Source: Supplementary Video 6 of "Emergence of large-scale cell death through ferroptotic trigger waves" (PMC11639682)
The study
The authors treat cultured human cells with erastin, which blocks cystine uptake and induces ferroptosis (iron- and lipid-peroxidation-dependent cell death). They start death locally with blue light, film the population, and test what chemical perturbations do.

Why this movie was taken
It tests the role of iron. The cells are human retinal pigment epithelial (RPE-1) cells in erastin, stained with a far-red nuclear DNA dye (siR-DNA). Dye fluorescence is shown from dark blue/cyan to white; an increase reports cell death. The red dashed circle marks the area exposed to blue light (photoinduction). The iron chelator deferoxamine (DFO; 80 µM in the matching figure) was added 11 h after photoinduction, labelled '+DFO'. Outlines mark the border of cell death at successive timepoints; the yellow one marks the time of DFO addition. Single panel, tiled widefield images, generally one per hour. The printed clock starts at 0h, probably photoinduction. Scale bar 400 µm according to the caption.

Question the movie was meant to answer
Where and when do cells die relative to the lit area, and does anything change after DFO is added?

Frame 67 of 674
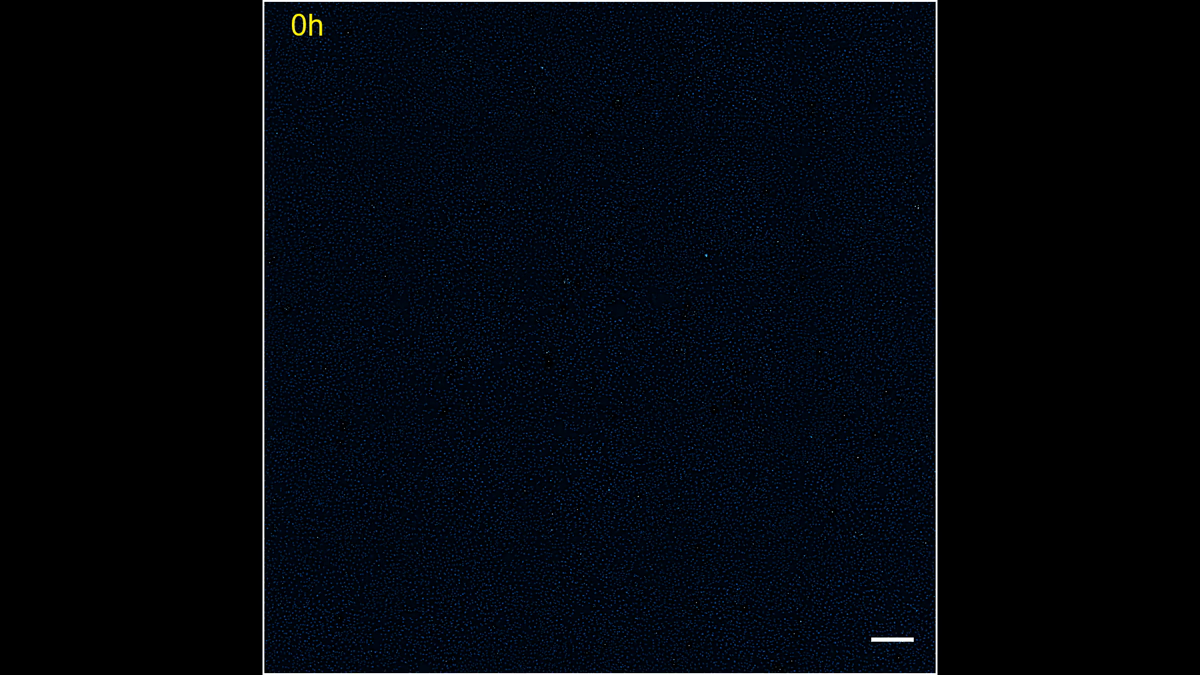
The RPE-1 cells form a near-confluent epithelial sheet, over 6 mm across by the scale bar, and at 0 h almost all of them appear alive: siR-DNA marks thousands of evenly spaced nuclei at a low, similar level. Only scattered single nuclei are bright, probably isolated dying or dead cells, though mitotic cells with condensed chromatin could look similar. They do not cluster, so no focus of death exists yet.

Known biology says this sheet is primed rather than healthy. Cells normally import cystine through system xc⁻ and use it to make glutathione, which GPX4 needs to detoxify lipid peroxides. Erastin blocks that import, so glutathione should be falling and membranes becoming vulnerable, although siR-DNA cannot report either. Labile ferrous iron drives the dangerous step, splitting lipid hydroperoxides into radicals that attack neighbouring lipids until the plasma membrane fails. Blue light presumably supplies a local oxidative push past that threshold.

The experiment asks whether death stays with the lit cells or passes to unlit neighbours, and whether any such spread keeps needing iron, which DFO will chelate at 11 h. This uniform sheet is the baseline: a later ordered front could not simply trace a pre-existing patch of dead cells.

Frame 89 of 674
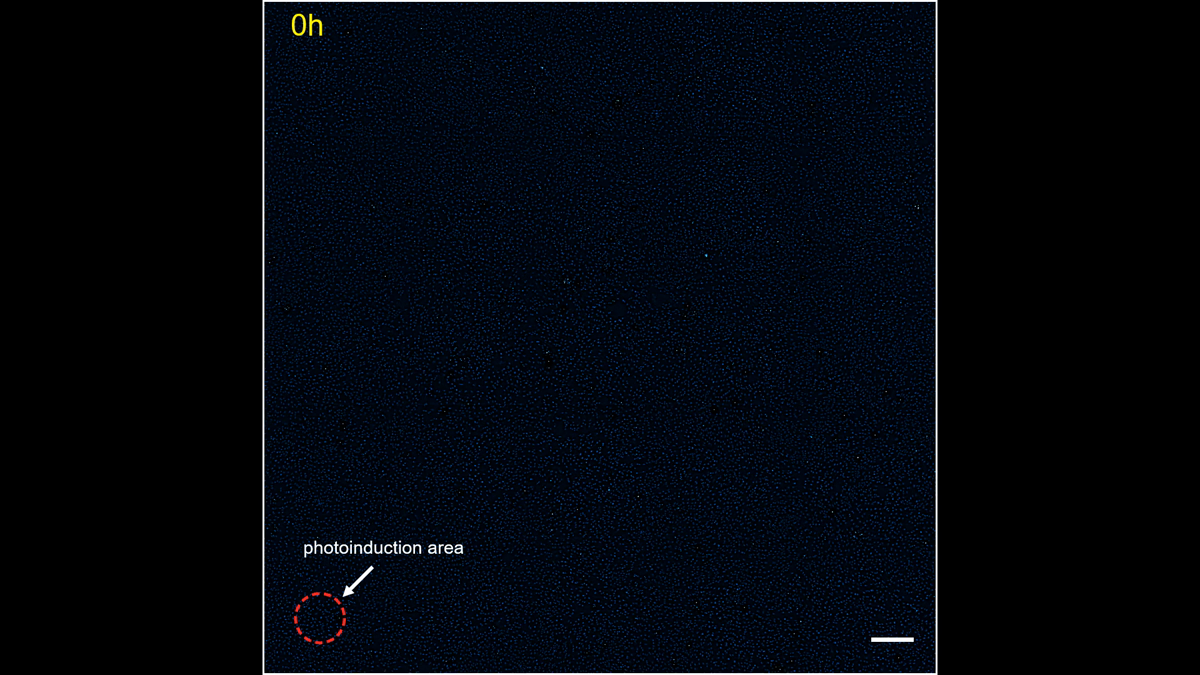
The cells have not visibly changed: the clock still reads 0 h, and the same scattered bright nuclei persist. What is new is the location of the trigger. The lit cells occupy a patch about 0.5 mm across near one corner of the imaged sheet, under 1% of its area, and their nuclei are as dim and evenly spaced as those of unlit neighbours. Illumination has therefore not produced visible death by this timepoint, if this image was taken after it. A delay would be plausible, because lipid peroxides probably have to build up before membranes fail, but a single timepoint cannot show one.

This layout makes the test clear. Death caused by light alone should stay roughly within the patch, whereas death passed between cells should travel outward through millimetres of erastin-treated, unlit sheet. Spontaneous erastin killing should instead appear at scattered sites.

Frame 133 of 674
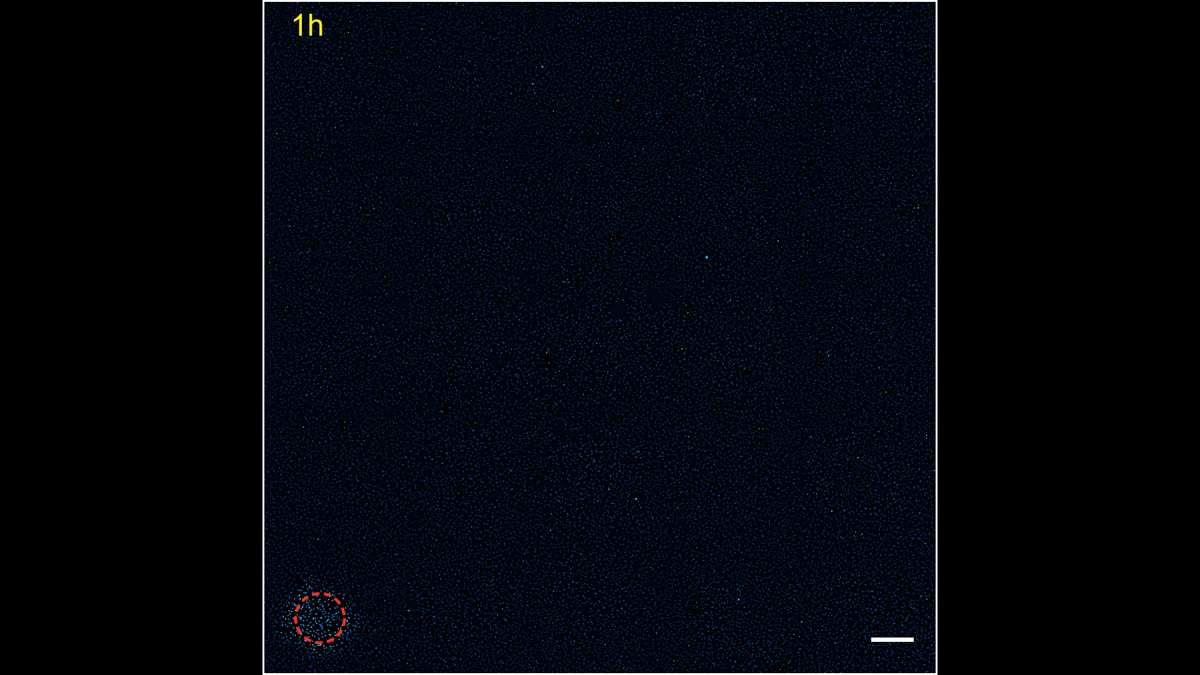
The lit cells have begun to die, within the first hour. siR-DNA rises in most nuclei inside the illuminated patch and in a ragged fringe about 0.1 mm beyond its rim, a few cells deep, while the rest of the sheet stays at baseline. Blue light therefore set both the place and the time of death, and the isolated bright nuclei elsewhere have not seeded foci of their own.

Underneath, light-generated oxidants have probably pushed glutathione-poor cells past the point where lipid peroxidation sustains itself through iron. Dying cells probably brighten because failing membranes and condensing chromatin let more dye bind. Most of these nuclei are at an intermediate level, so the signal may still be rising.

The fringe is ambiguous: stray light beyond the marked patch could kill those cells directly, or death may already be passing to neighbours. Only continued outward advance, long after illumination, would separate the two.

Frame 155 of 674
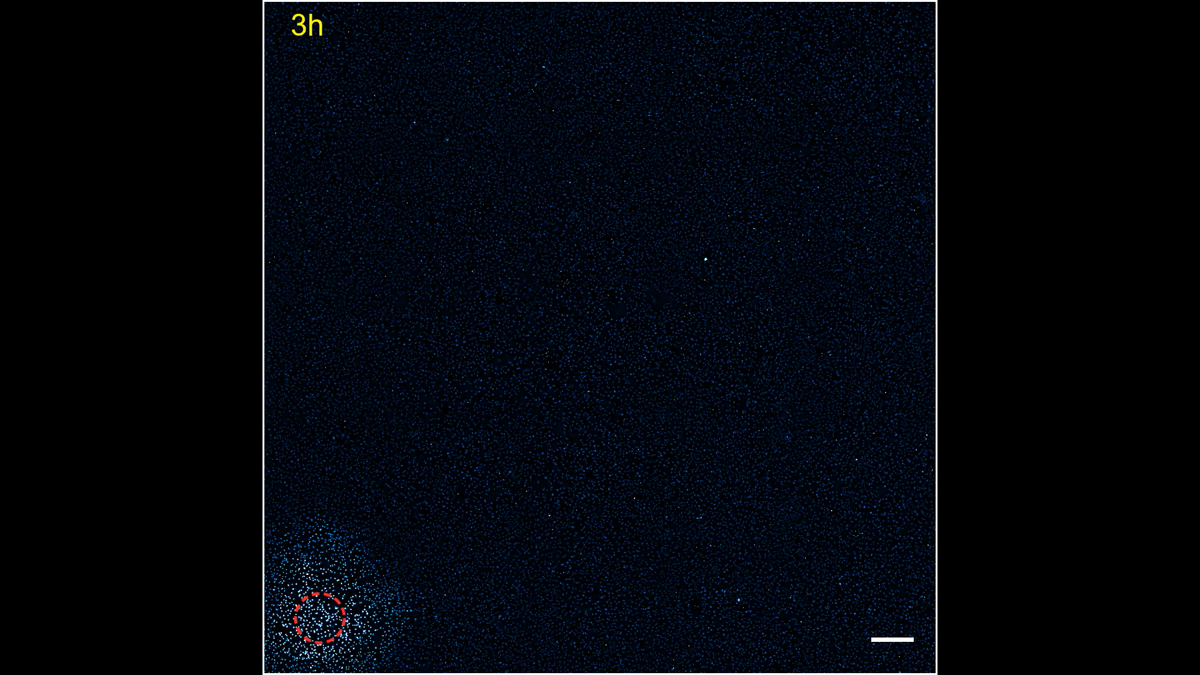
Death is now passing into cells that were never deliberately lit. From about 0.1 mm beyond the illuminated patch at 1 h, the ragged edge of siR-DNA-bright nuclei reaches roughly 0.3 mm at 2 h and 0.6-0.7 mm at 3 h, while more distant cells stay at baseline. Nuclei are brightest in and around the patch and grade to intermediate near the edge, so cells are being recruited outward in sequence, with the signal still rising after each begins to die.

The advance, about 0.25-0.3 mm per hour (4-5 µm/min), shows no slowing yet. A toxic product simply diffusing from the lit cells should weaken and slow with distance. A relay fits better: each peroxidizing cell probably pushes its glutathione-poor neighbour past threshold, and that cell regenerates the signal through iron-driven lipid peroxidation. Scattered light killing distant cells later remains possible, but becomes less likely as the front travels. Neither the messenger nor the need for iron is shown yet.

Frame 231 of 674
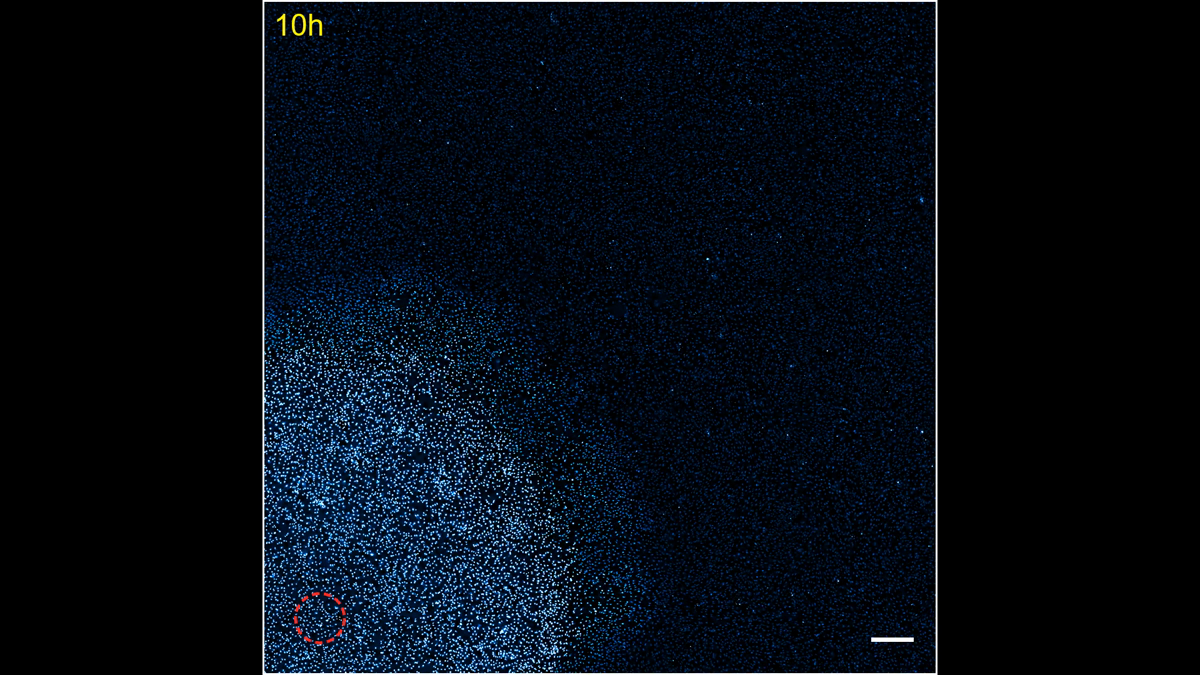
The erastin-treated sheet is now carrying a self-sustaining wave of death. The edge of rising siR-DNA advances from about 0.7 mm beyond the lit patch at 3 h to about 3 mm at 10 h, a nearly steady 0.33 mm per hour (5-6 µm/min), similar in all visible directions. Pure diffusion from the lit cells would have reached less than twice as far over this time, not about four times. Neighbours therefore probably regenerate the signal, and scattered light is now an unlikely explanation.

Cells ahead of the edge stay at baseline and form no new foci, so they are susceptible but need a trigger from their neighbours. A band of intermediate nuclei 0.7-0.8 mm wide separates them from the brightest ones, suggesting each cell takes roughly two hours to become fully stained. Nuclei nearer the origin have since dimmed somewhat, perhaps through DNA loss or bleaching, not recovery.

This steady pre-DFO speed is the baseline for testing whether propagation needs iron.

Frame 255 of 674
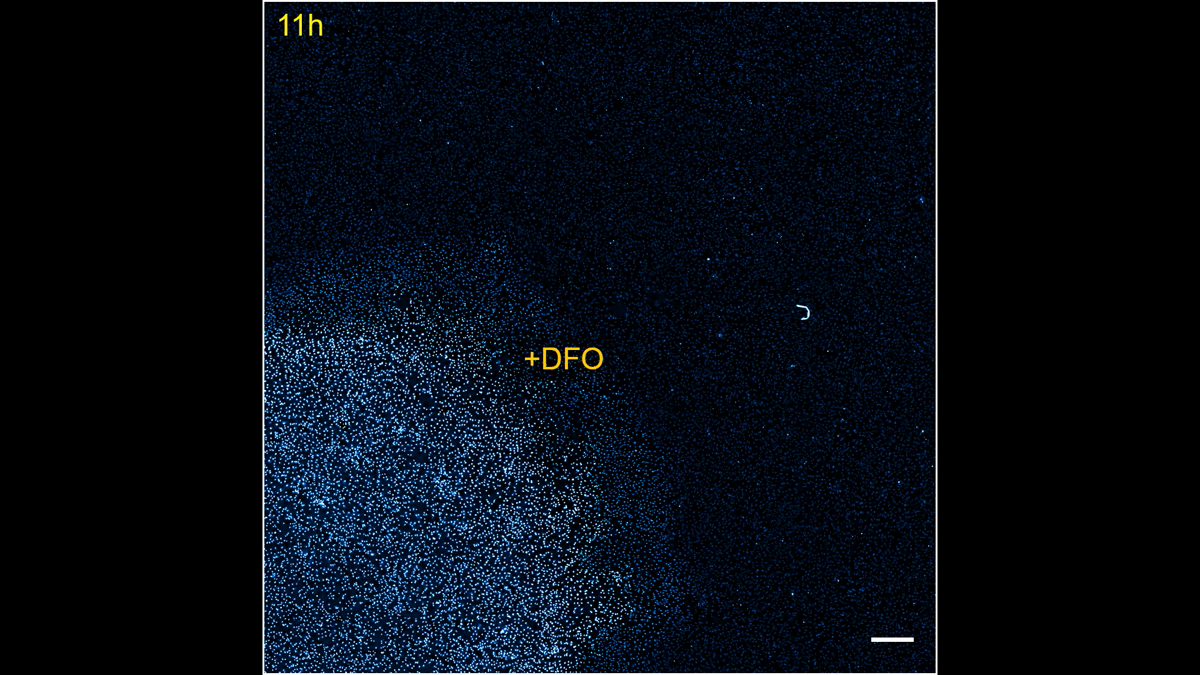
The wave is still being relayed at full pace when the chelator goes in. Between 10 h and 11 h, the outer edge of rising siR-DNA recruits roughly another 0.2-0.35 mm of unlit cells, reaching about 3.3 mm beyond the lit patch. The band of intermediate nuclei remains about 0.7-0.8 mm wide as cells behind it brighten and new ones join ahead. This advance belongs to the hour before DFO, so it says nothing yet about the drug's effect.

The sheet now holds three populations: dead cells, cells already peroxidizing, and untouched but erastin-primed cells beyond the edge. DFO binds ferric iron and should starve the Fenton chemistry, but it is known to enter cells slowly, largely by endocytosis, so a lag is plausible. If the relay needs iron, recruitment should stop while cells already committed may still brighten. Adding medium could also dilute or mix an extracellular messenger, so a stop alone would need a vehicle control.

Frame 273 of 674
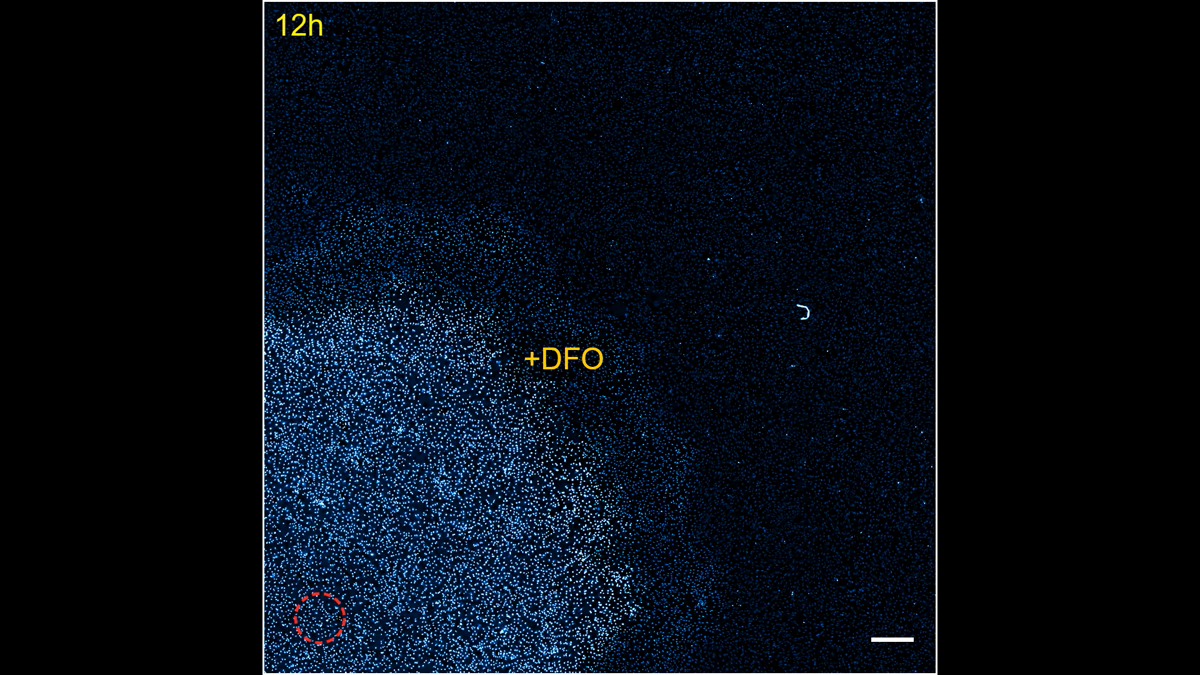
Death is still being passed to new cells one hour after DFO addition, so the chelator has not stopped the wave at once. siR-DNA has risen in another 0.2-0.3 mm of unlit sheet on average, against roughly 0.35 mm per hour before, taking the front to about 3.4-3.8 mm beyond the lit patch. Completion also lags: the border of fully bright nuclei moves only about 0.2 mm, so just the inner part of the intermediate band has finished dying. One hour cannot separate a first drug effect from ordinary variation.

The persistence does not argue against a need for iron. DFO enters slowly, and siR-DNA probably lags behind lipid peroxidation, so the newly stained cells may have been triggered before enough iron was chelated. DFO also acts outside cells: in HeLa cells it blocked spread to neighbours without sparing the cells triggered first (PMC11947162).

The front has become less even: one flank has barely moved while the adjacent sector advanced about 0.3 mm or more, with a few faintly raised nuclei just ahead. This could be early, patchy failure of the relay or ordinary local variation.

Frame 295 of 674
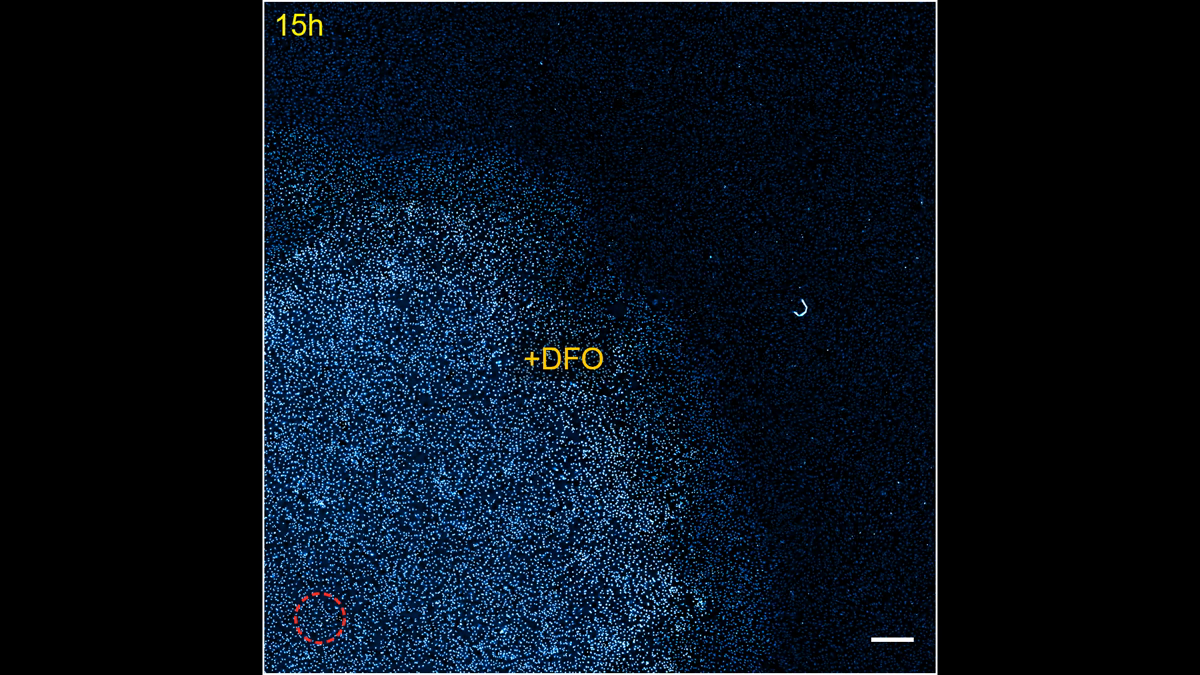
The wave is still recruiting cells four hours after DFO, but the relay now appears to be losing speed. The outer edge of rising siR-DNA moves about 0.5-0.7 mm in three hours, to roughly 4.0-4.5 mm beyond the lit patch. That is near 0.2 mm per hour, against about 0.35 before the drug.

Each cell also takes longer to die. Nuclei whose signal first rose at 11-12 h need about 3 h to become fully bright, against 1.7-1.8 h for cells reached before 9 h. The intermediate band therefore stays wide although the edge is slower: about 0.8-1.0 mm in the lateral and diagonal sectors, and 0.6-0.7 mm in the upper sector, where many nuclei complete together by 15 h. The border of completed death becomes ragged as sectors fall out of step. Chelation probably limits iron-driven peroxidation both in newly reached cells and in those already brightening; a diluted messenger or altered medium could slow recruitment too.

The flank that lagged at 12 h resumes, its faint nuclei joining the front by 13 h, which fits local variation better than a failed relay there.

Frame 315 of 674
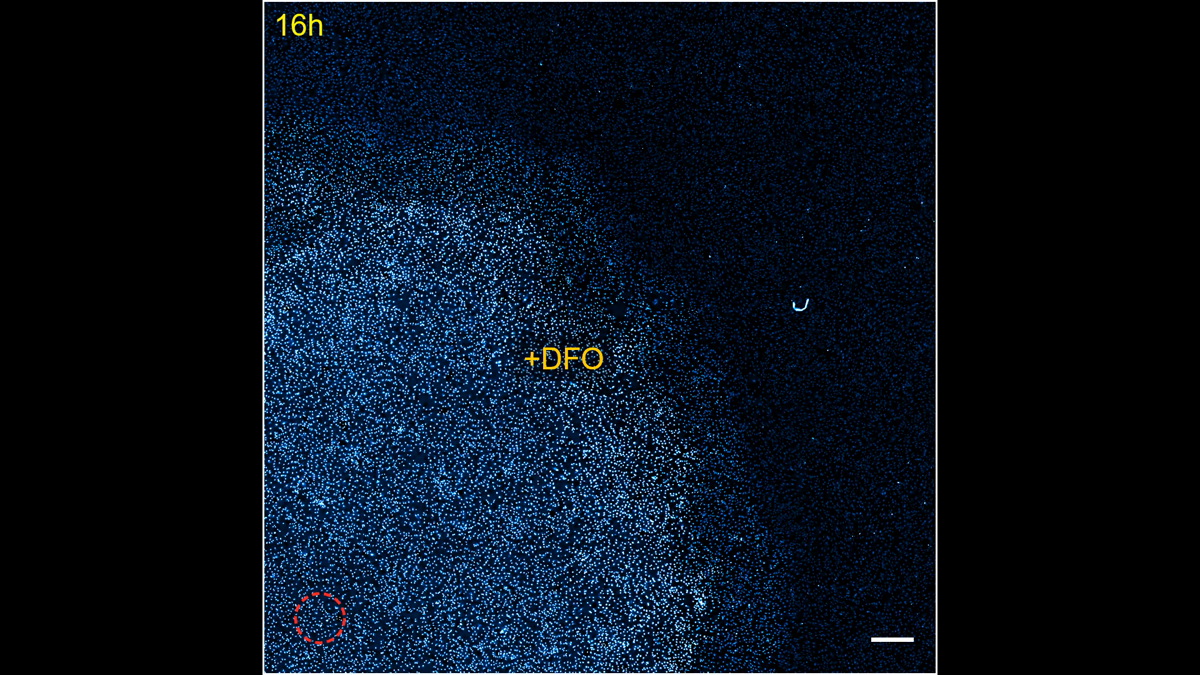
The relay still recruits cells five hours after DFO, but more slowly. The outer edge of rising siR-DNA gains only about 0.1-0.2 mm this hour, roughly half or less of the pre-drug pace, reaching about 4.2-4.7 mm beyond the lit patch.

Newly recruited cells are also dying more slowly. In the upper sector the fully bright nuclei end near 3.9 mm, about where the front stood at 12 h, and many cells beyond remain intermediate well past the roughly two hours that staining took before. The flank and lateral sector, which had lagged, fill in by about 0.2-0.4 mm. Chelation is probably limiting iron-driven peroxidation, so each cell crosses threshold later and passes on a weaker trigger; dye depletion could also mute the staining.

The intermediate band is 0.7-0.8 mm wide, as before the drug, behind an edge that moves half as fast, so recruitment and completion have slowed together. Neither has stopped.

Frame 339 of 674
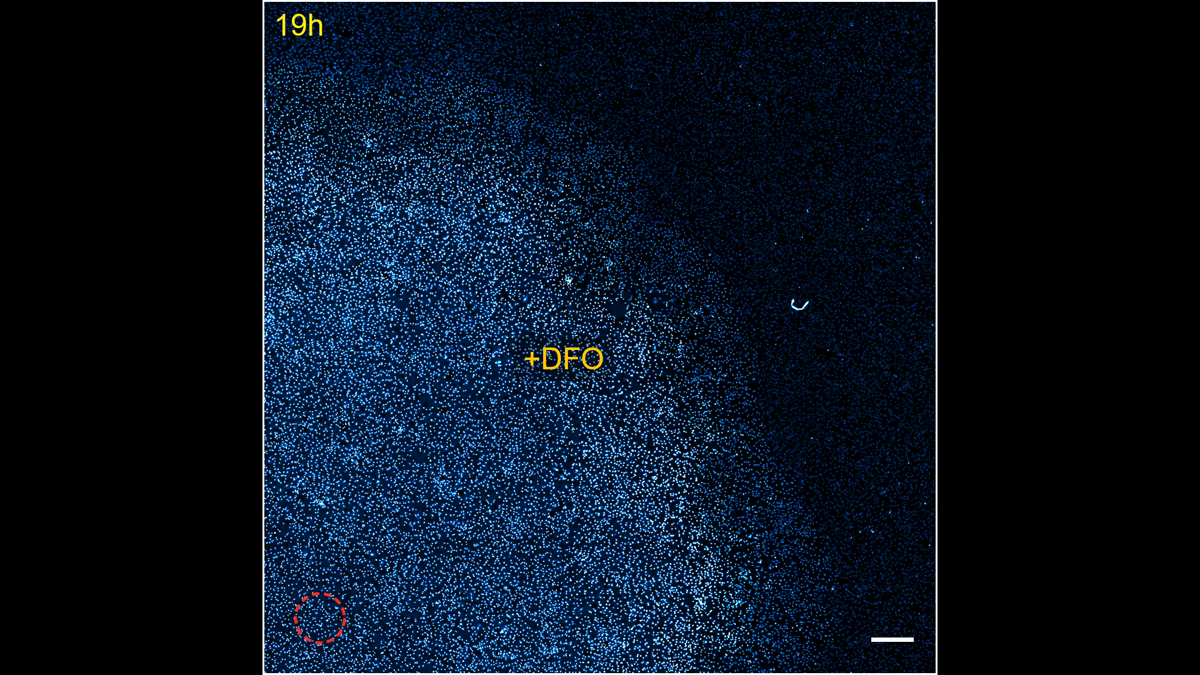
The weakened relay is still passing death outward eight hours after DFO, now at a roughly steady slow pace rather than fading to a stop. Over these three hours, the edge of rising siR-DNA recruits another 0.35-0.5 mm of cells, reaching about 4.6-5.0 mm beyond the lit patch. That is 0.12-0.17 mm per hour, under half the pre-drug speed.

Cells caught in the intermediate state do complete their death: in the upper sector, fully bright nuclei now extend to about 4.2 mm, most filling in by 18-19 h. The intermediate band stays near 0.7-0.8 mm wide, so at this front speed each cell takes perhaps 5 h to stain fully, against roughly two before.

This fits chelation leaving enough usable iron for peroxidation to build and trigger neighbours, but more slowly. Late filling makes dye depletion a weaker explanation for the earlier stall. Without a vehicle control, waning messenger or altered medium remain possible causes.

